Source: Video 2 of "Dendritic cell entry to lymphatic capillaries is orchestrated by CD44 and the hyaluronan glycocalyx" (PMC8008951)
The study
The authors ask how the hyaluronan coat on the surface of dendritic cells is held and organised, whether the receptor CD44 is involved, and what this means for how dendritic cells interact with lymphatic endothelium, which carries the hyaluronan receptor LYVE-1. They use cultured cells and mouse skin.

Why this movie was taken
It is the control condition (control IgG) for experiments with anti-CD44 antibodies, and is a digital zoom of a wider-field movie. LPS-matured human monocyte-derived dendritic cells, labelled with the cytoplasmic dye CMFDA (green), were placed on a confluent monolayer of primary human lymphatic endothelial cells. LYVE-1 on the endothelium is labelled with the non-blocking antibody 6A conjugated to DyLight 650 (red). Single panel, live spinning disc confocal, 20x objective, 37 °C. The printed clock (min:sec) runs from 00:00 to 59:45 over 240 frames, which works out at about 15 s per frame. Scale bar 20 µm.

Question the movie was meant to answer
How do dendritic cells behave on the lymphatic endothelial monolayer, and does the LYVE-1 label near them change over time, and if so how?

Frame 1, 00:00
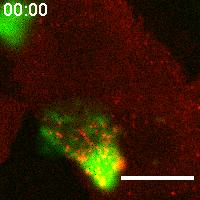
Dendritic cells carry antigen out of tissue by entering lymphatic vessels, so they must adhere to and cross lymphatic endothelium. In earlier work, the hyaluronan coat on the dendritic cell was shown to engage endothelial LYVE-1, a receptor that binds weakly as single molecules and much better when clustered (PMC4825007). CD44 is the candidate anchor for that coat. Under control IgG it should be unblocked, so this movie gives the baseline for how contact and LYVE-1 organisation develop together.

Contact is already established at time zero. One dendritic cell is polarised, with a thick, CMFDA-rich body and a thin, patchy lamella spread over the endothelium. LYVE-1 is diffuse and faint across most of the endothelial cell, but under this dendritic cell it is gathered: puncta and a short streak lie beneath the lamella, and brighter patches lie beneath and beside the body, at the rear. Dye bleed-through is an unlikely cause, since a second, similarly dye-rich dendritic cell at the edge of view shows no more LYVE-1 signal than plain endothelium. Probably hyaluronan is cross-linking LYVE-1 locally, though membrane folding or label taken up by the dendritic cell could also contribute. The dark neighbouring areas are probably endothelial cells low in LYVE-1, as the monolayer is described as confluent.

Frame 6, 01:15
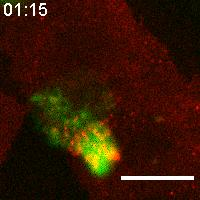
The dendritic cell is crawling over the endothelium, thin lamella first. In 75 s, its front advances about 6 µm away from the body while the rear follows by roughly 3-4 µm, so the cell lengthens slightly. Actin growth at the front and myosin contraction at the rear probably drive this.

LYVE-1 follows two patterns. The short streak and some puncta beneath the lamella hardly move, so the body closes in on them while the newly extended front has few bright spots. This suggests that clusters hold their place in the endothelial membrane while the dendritic cell slides over them, and that new ones take longer than a minute to build. The large patch beside the body instead travels with the rear, and the vacated area has no bright trail. Probably bound hyaluronan tows LYVE-1 through the membrane, though label picked up by the dendritic cell would look the same.

The second dendritic cell leaves without exposing comparable clusters, so contact there was perhaps weaker or less close.

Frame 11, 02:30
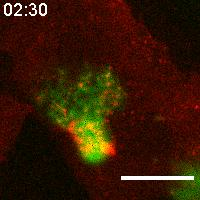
The dendritic cell stops pushing in one direction and explores more widely. The old front draws back slightly while a second lobe strengthens on the other side. By 01:45 the two flank a dye-poor gap, which fills by 02:30 to leave a broad fan about 6 µm further forward. Actin-driven lamella is probably spreading across the gap, although a raised veil settling into the focal plane would look similar. The body follows by about 3 µm.

LYVE-1 puncta now appear beneath the expanding fan, some where the lamella had arrived less than a minute before. This weakens my earlier estimate that clusters need more than a minute to build. Small hyaluronan contacts may nucleate them quickly, though carried label remains possible.

Along one flank of the body, separate puncta give way to thicker patches, which suggests that clusters merge or are swept together. The large rear patch keeps moving with the body. Another dendritic cell arrives at the field's edge, with no obvious new clusters yet.

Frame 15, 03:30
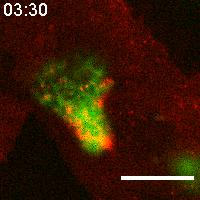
The dendritic cell turns by withdrawing one side of its fan while still extending the front, and the withdrawing side gathers LYVE-1. That flank pulls in by roughly 5 µm, leaving a narrow projection, while the front gains about 3 µm and the rear follows by 2-3 µm.

Beneath the retracting lobe, scattered LYVE-1 puncta draw inward from 03:00 and by 03:30 form two thick patches, one at the projection and one in the concave edge. No comparable trail remains on the vacated endothelium. This strengthens the idea that clusters are swept together: hyaluronan still bound to LYVE-1 probably drags it through the endothelial membrane as the edge withdraws. Folded membrane, or label carried on the dendritic cell, could look similar.

Central puncta and the opposite flank's patches stay nearly in place, so the dragging is local, while the large rear patch keeps following the body. The second dendritic cell, rounded and blurred, gathers no evident LYVE-1, but it may lie above the focal plane.

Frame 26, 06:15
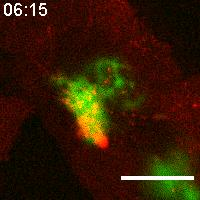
The dendritic cell reverses its steering while its rear, probably a uropod, becomes almost anchored. From about 04:30 it sends thin lamella out over the flank it had just withdrawn, reaching some 8 µm past the old edge by 06:15. The opposite side of the fan retracts by about 5 µm, and dense cytoplasm fills its base. The rear, which had moved about 11 µm in the first 3.5 min, shifts only about 2 µm, so the front explores without the body following far.

LYVE-1 again moves with retraction. The two patches on the earlier withdrawing flank draw into the neck by 05:00, leaving no bright trail. Patches along the body then thicken into a nearly continuous zone toward the rear, which supports sweeping and merging. Other work describes dendritic cells attaching to LYVE-1 by the uropod, where CD44 concentrates, before the lamella searches for junctions (PMC8393520). This cell behaves that way, so its LYVE-1-rich rear may be a tether; CD44 is not labelled here, and stalled contractility would also hold it. Beneath the new lamella only a few small puncta appear, which fits young contacts that have yet to accumulate receptor.

The second dendritic cell spreads into view, still blurred and without clear new clusters.

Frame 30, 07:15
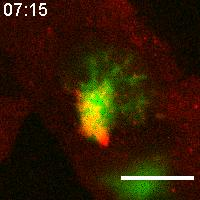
The dendritic cell now commits to the turn: it collapses its old flank and broadens its lamella on the opposite side. The narrow projection pulls in by about 6 µm, mostly within 30 s, and the thin lamella opens from a curled lobe into a wide, ridged fan. The rear stays put, so the body swings around it, consistent with the tether idea.

LYVE-1 again follows the retracting edge. Separate puncta along that flank and across the body merge into a nearly continuous zone joined to the rear patch, leaving only a faint spot on the vacated endothelium. Probably hyaluronan-bound receptor is being dragged and compacted, though overlapping membrane folds could add to it.

Some small puncta now at the fan's edge were there before dye-filled lamella reached them, so not every spot beneath new lamella is freshly nucleated, as I had suggested.

The second dendritic cell, still blurred, travels about 8 µm toward the first. It leaves one LYVE-1 spot in place and gathers none, suggesting looser contact.

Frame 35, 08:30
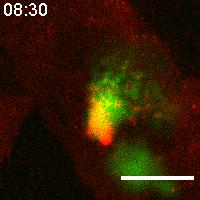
The dendritic cell is now carrying through its turn: the lamella advances while cytoplasm begins to follow, but the rear still holds. The fan reaches about 7-8 µm farther over the endothelium, the abandoned flank pulls in by roughly 3 µm, and dense cytoplasm bulges toward the new side. The rear tip moves less than 1 µm, consistent with the proposed tether.

LYVE-1 behaves differently at the two edges. Beneath the advancing fan, puncta become more numerous, yet several that can be followed stay within about 1 µm of their original positions, so lamella seems to spread over them without strong pulling. At least one lay ahead of the fan. The last spot on the retracting flank is instead drawn into the LYVE-1-rich rear zone, leaving no bright trail. Probably contractility pulls hyaluronan-bound receptor rearward, although carried label still fits.

After a pause, the second dendritic cell closes to within a few micrometres of the first's rear, still blurred and without gathering LYVE-1.

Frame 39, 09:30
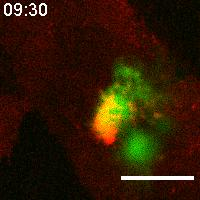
The dendritic cell shifts from spreading to gathering itself in. The inner side of its fan withdraws by about 5 µm, its thin outer veil thins or lifts away, and cytoplasm fills a compact lobe at the front. So the advance I described did not continue, although the turn persists. Myosin contraction is probably drawing the body toward the new side. The rear tip slips only about 1 µm, so any tether is firm but not fixed.

The LYVE-1-rich zone shifts 1-3 µm with the flank and again leaves no bright trail, consistent with towing or carried label. On the advancing side, a short streak holds its place until about 09:00, then shortens and nears the body, whose edge is also moving toward it. An outer spot stays put, so not every cluster is captured.

The second dendritic cell loses its trailing lobe, becomes compact and moves about 5 µm to lie alongside the first's rear. It still gathers no evident LYVE-1 and leaves a spot behind, consistent with loose contact or a position above the endothelium.

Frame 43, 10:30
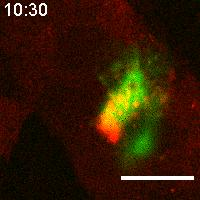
The dendritic cell now transfers its cytoplasm into the new front while its rear remains held. At 09:45 the front splits into two prongs around a dye-poor gap; they draw together by 10:15, and dense cytoplasm fills the lobe. A thin projection and faint veils continue ahead, about 4 µm beyond the old front. The LYVE-1-rich rear end slips only about 1 µm while dense cytoplasm draws forward by about 2 µm, so the cell elongates, probably as contractility pushes cytoplasm forward against a persistent tether.

The rear end is now LYVE-1-rich but dye-poor, making bleed-through still less likely; it could be clustered endothelial receptor or carried label on a thin tail. Along the inner flank, the advancing body covers ground where puncta lay, and discrete spots now show there, suggesting that cytoplasm moves over clusters as well as towing them.

A loose group of LYVE-1 puncta also brightens within about 30 s beneath a thin veil beyond the inner flank (10:00-10:30), so receptor is still being gathered at new contacts. The second dendritic cell extends a lobe toward the same area, so that veil may belong to either cell; this second cell's dense body still has no LYVE-1 patch. The outer spot I described as fixed can no longer be followed where that lobe arrives.

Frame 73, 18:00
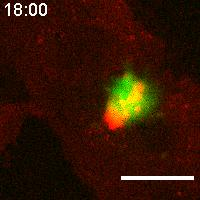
The dendritic cell gives up its elongated advance and contracts around the LYVE-1-rich zone. The front prongs and veils are mostly gone by 11:45; later lobes, including one toward the old flank at 14:15-15:30, are brief. Its rear creeps forward only about 3-4 µm in 7.5 min as the front falls back, so probing continues with little net travel. Myosin contraction against strong adhesion probably explains this; no crossing is evident.

LYVE-1 consolidates along the cell. Puncta beyond the inner flank are drawn into streaks pointing at the body by 11:45, are drawn in or covered by about 15:30, and by 18:00 form a thick ridge running back toward the rear patch. The brightly labelled area peaks at about 86 µm² near 14:00, roughly twice that at the start, then eases to about 75 µm², so recruitment has stopped outpacing loss. This fits hyaluronan-bound receptor being compacted, though folding or carried label could contribute. In other work such contacts develop into ring-like LYVE-1 cups around the dendritic cell (PMC8393520); no ring is resolved here. A few faint puncta now remain around the vacated rear, so towing is less complete than I described; some bonds may have broken, or membrane fragments been shed.

The second dendritic cell fades out by about 14:15, probably lifting away, and leaves no comparable LYVE-1 patch.

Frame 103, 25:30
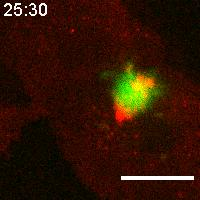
The dendritic cell has settled into a compact state in which it keeps probing but hardly travels. A forward lobe extends briefly at 18:45, a side projection by 20:30-21:45 is largely gone by 23:00, then another forms, while the body and rear creep only 2-3 µm in 7.5 min. Actin protrusion therefore continues, but strong adhesion probably limits progress; nothing shows crossing.

LYVE-1 now starts to be lost as well as rearranged. Its brightly labelled area falls from about 75 to 54 µm² while the diffuse label on the surrounding endothelium holds steady, so bleaching is an unlikely cause. The middle of the ridge becomes less distinct, a patch on the front flank stands out by 20:30 and broadens by 25:30, and the rear patch narrows. So consolidation was not a steady merger, as I had implied. The two patches stay about 10-11 µm apart and creep with the cell, consistent with hyaluronan-bound receptor being towed, or with label on the dendritic cell itself. The lost receptor could have dispersed in the membrane, been internalised or left the focal plane.

Faint LYVE-1 puncta persist behind the rear. Two small CMFDA-positive specks nearby stay fixed, possibly membrane fragments left by either dendritic cell.

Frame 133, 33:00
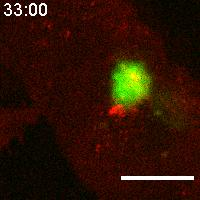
The dendritic cell is rounding up and loosening its hold at the rear. Its projections have mostly gone by 30:30, with only a short one returning at 31:45, and its dense cytoplasm draws about 2 µm away from the rear LYVE-1 patch. Myosin-driven contraction, with less actin protrusion, probably explains this. No crossing is evident.

LYVE-1 loss speeds up at both poles: the brightly labelled area falls from about 54 to 22 µm² while the surrounding endothelial label stays level. The front patch spreads into a band by 26:45-28:00, then contracts to roughly half its former area; clusters may be dispersing as contacts release, or this part of the contact may be leaving the focal plane. The rear patch shrinks to about a third, is nearly separate from the body by 30:30, and moves only 1-2 µm after 28:00, having crept along behind the cell until then. It briefly loosens into an arc of puncta around 33:00. This weakens my view that both patches travel with the cell and favours receptor held on the endothelium as hyaluronan bonds yield. A dye-poor tail or shed membrane carrying label remains possible.

A faint CMFDA-positive haze comes and goes nearby, perhaps an out-of-focus veil or another dendritic cell.

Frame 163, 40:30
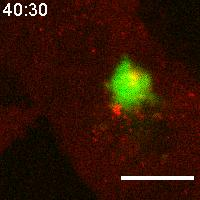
The dendritic cell resumes probing without travelling: a side projection appears by 35:30, and by 38:00 several short protrusions point in different directions, yet the body moves about 1 µm or less. Actin protrusion has probably restarted without the lasting polarity that would carry the cell forward. The body still abuts the rear LYVE-1 patch, so the rear release I described at 33:00 did not progress to detachment.

The loose rear LYVE-1 arc compacts by 34:15 and holds its place, narrowing to roughly half its earlier width by 40:30, while small puncta become more evident across the vacated endothelium, up to about 15 µm away. Clusters may be shedding from the patch as hyaluronan bonds yield, but endothelial ruffles, internalised receptor or shed membrane could also explain them. LYVE-1 signal over the body broadens around 36:15-36:45 as the cell probes, then shrinks again, so contact was briefly renewed; overall the brightly labelled area keeps falling, from about 22 to 16 µm².

Near the faint CMFDA haze, LYVE-1 puncta come and go, possibly brief contacts by another dendritic cell's thin veil.

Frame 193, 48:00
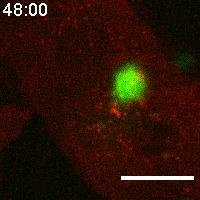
The dendritic cell stops probing and rounds up, so the restart I noted at 40:30 was brief. Its short protrusions are mostly gone by 43:00, and by 48:00 its dye-filled footprint has shrunk from about 12 to 9 µm wide while its centre stays put. Cortical contraction and a loss of spread contact probably explain this, perhaps with the body rising off the endothelium; no crossing is evident.

The distinct LYVE-1 patch over the body fades by 44:15, leaving a small spot at the rim by 48:00. The rear patch loosens, regathers and ends as a narrower streak in nearly the same place, barely linked to the body. This favours receptor held on the endothelium as hyaluronan bonds yield. Nearby puncta are most evident around 45:30-46:45, some bordering a label-poor oval that may be the endothelial nucleus; internalised receptor is therefore possible, as are dispersing surface clusters.

Another dendritic cell appears, faint and probably above focus, without gathering LYVE-1. The endothelial borders shift by a few micrometres, so the monolayer is moving too.

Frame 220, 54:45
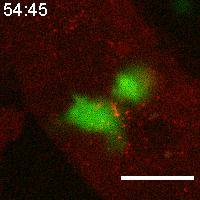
A broad CMFDA-filled lobe now spreads past the rear LYVE-1 patch. By 51:30 a thin veil joins the rounded dendritic cell to the area beyond the patch, and it reaches some 15 µm out by 52:30. The rounded cell's dense footprint has shrunk by about a third by then, but while dense cytoplasm fills the veil between 53:30 and 54:45 that footprint hardly changes, and from about 54:00 only a dim gap lies between the two masses. Haze was already here, so this is probably a second dendritic cell coming into focus and spreading on the endothelium. One cell repolarising and pouring cytoplasm through a narrow neck remains possible, since the taller part of the rounded cell lies out of focus. A narrow neck would also suit passage through the endothelium, but one focal plane cannot show that.

The LYVE-1 patch keeps its place, narrowing into a 4 µm streak between the two masses, with puncta along the lobe's edge. This strengthens the case for receptor held on the endothelium rather than carried label. Few bright clusters have formed beneath the new lobe, perhaps because contact is young. The faint dendritic cell leaves without gathering LYVE-1.

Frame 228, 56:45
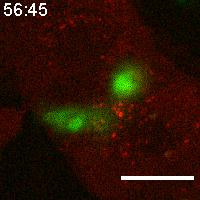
The CMFDA-filled lobe now behaves like a separate dendritic cell crawling away. It withdraws the tail beside the LYVE-1 streak, sends out and loses a side projection by 56:30, then elongates so that its front gains about 6 µm. The rounded dendritic cell shifts only about 2 µm, and no bridge is visible as the distance between them grows. This strengthens the reading of two cells, though a thin out-of-focus link remains possible. The crawling cell dims from 56:00 while the rounded one stays bright, so it has probably thinned or left the focal plane; entry beneath the endothelium cannot be judged.

The LYVE-1 streak loosens into separate puncta from 55:30, staying within about 1-2 µm of its old place. Probably hyaluronan bonds are yielding and clusters dispersing on the endothelium, although shed membrane remains possible. Puncta also persist beyond the withdrawn tail, and some show beneath the thinning rear, perhaps unmasked rather than newly formed.

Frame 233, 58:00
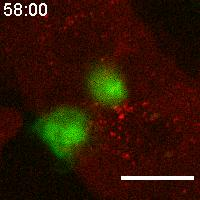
Both dendritic cells are now remodelling and moving the same way, while the LYVE-1 clusters stay behind. The crawling cell withdraws its thin rear by about 6 µm and swaps its elongated shape for a broad front, sending a veil over the neighbouring LYVE-1-poor area by 57:30 that cytoplasm partly fills by 58:00. It also brightens, so the dimming I noted at 56:45 was probably a passing change in thickness or focus, not departure beneath the endothelium.

The rounded cell repolarises too. From about 57:15 its far edge spreads some 6 µm away, but its dense core moves only about 3 µm and still abuts the LYVE-1 cluster, perhaps held there by remaining hyaluronan bonds.

The brightest LYVE-1 spot stays within about 1 µm, and discrete puncta stand out on the ground just vacated. This supports clusters held on or in the endothelium and unmasked as cytoplasm leaves, though shed membrane remains possible. No comparable bright clusters form under the new front, where contact is young and LYVE-1 scarce.

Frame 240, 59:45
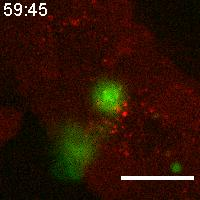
The rounded dendritic cell abandons its new front and contracts back against the LYVE-1 cluster, so the repolarisation I noted at 58:00 was brief. Its far edge withdraws about 4 µm by 59:00 and its core shifts roughly 2 µm to overlap the nearest LYVE-1 spots, consistent with remaining hyaluronan bonds holding it, though contractility alone could round it up.

The crawling dendritic cell drops its side lobe by 58:30 and moves about 6 µm along the LYVE-1-poor border. It then dims and blurs, probably lifting or thinning; crossing cannot be judged. A faint CMFDA haze trails toward the puncta, so a thin veil or link between the two cells remains possible.

The brightest LYVE-1 spot stays within about 1-2 µm, while puncta on the vacated ground become sparser, suggesting dispersal, internalisation or loss of focus. Puncta sharpen far from either cell too, so not all reflect dendritic contact. Over the hour, the brightly labelled LYVE-1 area at the adherent dendritic cell roughly doubled by 14:00, then shrank to a few spots covering about 2 µm², while the surrounding endothelial label barely dimmed. Other dendritic cells in this view passed without gathering a lasting patch.

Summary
Dendritic cells enter lymphatics by gripping and crossing the endothelium. Earlier work showed that their hyaluronan coat engages LYVE-1, whose binding strengthens when it is clustered (PMC4825007), and that they attach by a CD44-rich uropod while the lamella explores (PMC8393520). Here, one dendritic cell already touches the endothelium at 00:00, with LYVE-1 puncta beneath its lamella and patches at its body. It crawls and turns until about 10:30. Retracting edges appear to sweep LYVE-1 toward the body and rear (03:30-07:15), while some puncta beneath advancing lamella hold their place. The bright LYVE-1 area roughly doubles, to about 86 µm² near 14:00, as net travel largely stops. The cell keeps probing, probably held by adhesion, while the LYVE-1 ridge resolves into two patches (25:30) and shrinks steadily. From about 30:30 the rear patch starts to separate from the body. By 48:00 the cell is rounded beside a narrow LYVE-1 streak, which later breaks into puncta (55:30-59:45). A CMFDA-filled lobe appearing around 51:30 is probably a second cell that crawls away. Crossing was never evident, and one focal plane cannot exclude it.

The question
The movie answers partly. Dendritic cell behaviour changes from polarised crawling (00:00-10:30) to probing with little travel (18:00-40:30) and then rounding (48:00). LYVE-1 near this cell clearly changes: puncta and patches at 00:00, a rear-rich zone at 06:15, a peak near 14:00, a thick ridge at 18:00, about 22 µm² at 33:00, a small streak at 48:00 and scattered spots at 59:45. The surrounding endothelial label barely dims, so bleaching does not explain the loss. Dispersal is not universal: in the wider control field, another dendritic cell still holds a large LYVE-1 patch at 59:45. Other cells in this view gathered no lasting patch, so proximity alone is not enough, although some were out of focus. The movie does not show how clustering began, whether hyaluronan or CD44 drives it, or whether dendritic cells cross. In the study's two anti-CD44 fields, dendritic cells almost never showed comparable LYVE-1 patches, which fits a role for CD44, but those fields held fewer cells and each is a single example.

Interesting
1. The cell stops travelling as LYVE-1 consolidates at its rear (06:15-18:00), the end that should be the uropod. Clustered receptor could act as a brake or anchor, or a stalled cell could simply gather more receptor. The timing is fairly clear, the cause uncertain. Hyaluronidase or blocking LYVE-1 antibody, added mid-arrest, should free the cell if the clusters hold it.

2. The LYVE-1-rich rear becomes dye-poor (10:30) and creeps after the cell until about 28:00, then stays within about 2 µm of one place as the body draws away (30:30-59:45). I moderately favour endothelial clusters that are towed while bound and outlast close contact; a dye-poor tail or shed membrane carrying label is possible. Separate membrane labels for each cell type, with z-stacks or electron microscopy, would distinguish them.

3. LYVE-1 puncta are evident late, well away from the adherent cell (48:00, 59:45). They could be internalised receptor, old contact sites, or antibody-induced clustering; focus may contribute. My confidence in any one cause is low. Imaging labelled endothelium without dendritic cells, using monovalent antibody fragments and an acid wash to strip surface label, would test this.

